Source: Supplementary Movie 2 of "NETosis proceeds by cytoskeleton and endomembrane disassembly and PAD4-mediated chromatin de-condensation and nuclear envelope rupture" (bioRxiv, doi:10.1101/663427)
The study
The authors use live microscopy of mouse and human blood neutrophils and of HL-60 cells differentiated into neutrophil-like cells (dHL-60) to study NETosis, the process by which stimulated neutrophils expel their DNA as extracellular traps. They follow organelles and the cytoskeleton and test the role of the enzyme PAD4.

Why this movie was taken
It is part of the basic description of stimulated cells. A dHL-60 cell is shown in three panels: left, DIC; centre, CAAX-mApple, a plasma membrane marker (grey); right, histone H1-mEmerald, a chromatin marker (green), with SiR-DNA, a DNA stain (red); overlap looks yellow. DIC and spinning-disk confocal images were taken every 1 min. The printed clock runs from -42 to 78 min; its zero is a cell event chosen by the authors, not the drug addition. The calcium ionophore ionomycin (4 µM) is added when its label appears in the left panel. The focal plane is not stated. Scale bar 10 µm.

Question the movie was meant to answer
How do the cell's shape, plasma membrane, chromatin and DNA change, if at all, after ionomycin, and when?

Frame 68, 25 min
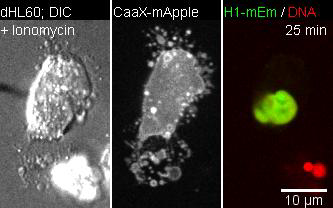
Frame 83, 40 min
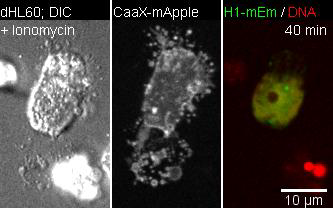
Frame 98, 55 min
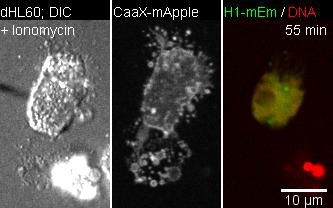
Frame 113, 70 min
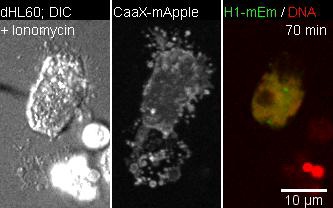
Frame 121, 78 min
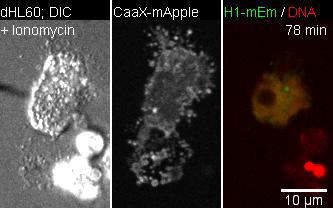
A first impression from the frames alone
Small histone H1-rich, DNA-poor foci survive nuclear rupture and last about 50 minutes. Seen: once the chromatin has spread, a compact spot with far more H1 than SiR-DNA stays at nearly the same place to 78 min. Similar patches mark the front-facing chromatin edge. By eye the main spot stays distinct at 75-78 min while H1 around it falls, so it does not behave like freely exchanging H1. At 25 min an H1-rich lobe bulged on roughly the same side, so the spot may be what remains of it. Inference: it could be H1 aggregates, H1 bound to nucleolar RNA or to envelope fragments, or resistant heterochromatin that excludes the dye. The notes do not explain it.

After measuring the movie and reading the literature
One histone H1 spot outlasts nuclear rupture
In one dying neutrophil-like cell, a single spot under a micrometre wide stays brighter in tagged histone H1 than its surroundings for about 50 minutes after the nucleus bursts, but what it is made of, and whether it existed before, cannot be told from this movie.

What cannot be tested comes first: this is one spot in one H1-mEmerald cell, none of the four other movies opened carries H1, and FRAP, a second marker and unclipped channels are not available. Cause and mechanism are therefore untested.

The nucleus breaks at 25 min. From that frame a compact H1-mEmerald spot sits in the lobe that bulges upward, moves about 1.4 µm as chromatin spreads, and then stays nearly fixed until 78 min. It is about 0.9 µm wide, the strongest compact green peak in 7 of 7 sampled frames from 69 to 121, and visible in the published overlay of the same cell at 29 and 75 min. So it is real.

The time course is suggestive only. Chromatin H1 falls by about a third in 45 min, and the spot's excess over its annulus by about 10%. SiR-DNA rises, then dips slightly in the last three frames. Uniform bleaching would dim excess and surround alike. But the spot's total brightness falls 28%, nearly as much as the chromatin's 32%, so the stability holds for the subtracted excess only, and display gamma is unknown.

Three parts of the first reading narrow. 'DNA-poor' is not shown: red contrast lies within the range of 517 control positions, and coarse chroma distorts red around a green spot. The safe statement is extra H1 without matching extra DNA. 'Survives rupture' is not testable: green is clipped until 24 min. And the foci are not one population: the rear speck appears only at rupture and fades to a third, the front-edge patch fades less.

What is it? The spot first lies at the rim of an H1- and DNA-poor pocket, which would suit a nucleolar remnant, and H1.0 is known in nucleoli (PMC5414669). But other tagged proteins also leave residual bodies, one cell each: PAD4-mEmerald branches after its soluble pool leaks, a lamin A focus, Lap2β and ER fragments in released DNA. Envelope remnant or overexpression aggregate fits as well. Free mEmerald shows no intranuclear focus, but in an unruptured, PAD4-edited cell. The H2B cell of Fig 4A shows threads. A bleach-resistant particle is not excluded for the main spot.

The paper pictures the spot without comment and says only that H1 becomes homogeneous. No report of residual H1 foci in NETosis turned up, but most hits were seen as abstracts, and the journal version could not be opened. What is new is a description, not a mechanism.

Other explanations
1. Compact chromatin remnant or fold (about 0.2): would predict matching DNA; red shows no peak, but the dye could be excluded and red is codec-limited. H2B-mEmerald in Fig 4A becomes thread-like with no single such spot (one cell).
2. Autofluorescent granule or stray particle (about 0.1): for the rear speck excluded as pre-existing (<=0.8 before rupture). For the main spot not excluded: clipping hides the earlier state, and a stable excess would also suit a particle. The mApple panel is slightly higher there (77 vs 70, 68 vs 62), but it was also 5-9 levels higher before rupture and is at Z=0.
3. Compression or display artefact (<0.05): the spot is in the Fig 1I overlay at 29 and 75 min. Only the red ring/hole is codec-affected.
4. Nucleolar remnant specifically: at frames 68-69 the spot lies at the rim of the upper of two H1- and DNA-poor pockets, but the link crosses a 12-px jump and clipped frames.
5. Bleaching of a uniform label: would lower excess and surround alike; 10% against 36% argues against it, 28% against 32% for total brightness does not.

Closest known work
Nearest opened: source preprint 10.1101/663427, same cell, spot visible but unremarked. PMC5414669 (review, opened by keyword): H1.0 in the nucleolus with RNA-metabolism proteins; same in giving H1 a place other than bulk chromatin, different in having no NETosis and no foci after rupture; the H1 subtype used here was not found stated. PMC6138659 (opened): chromatin swelling in NETosis; no match for histone H1, nucleol-, heterochromatin, foci. PMC7132277 (journal version): not available. Search openings only, not opened: PMC11062459 (H1 drives heterochromatin foci in Arabidopsis), PMC3463874 (PAD4 and heterochromatin decondensation), PMC6817590 (citrullination and calpain). Left as new: only the description of one H1-rich spot outlasting rupture in one cell; no mechanism.

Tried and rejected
Tracking from frame 67 failed (clipping and nuclear jump). G/R maps before frame 68 rejected because green is clipped. Red taken literally rejected because of chroma blocks; replaced by disc-ring contrast, control positions and a codec simulation. Wide-disc green contrast rejected as a detector: 20.4, control maximum 21.9; the narrow peak measure singles the spot out. Rear specks as pre-existing granules rejected. Cross-movie intensity comparison not made (different scaling). Early PAD4 focus counts in Movie 18 not used (clipped texture). The first submission's '10% against a third' is now given with the 28% fall of total spot brightness.

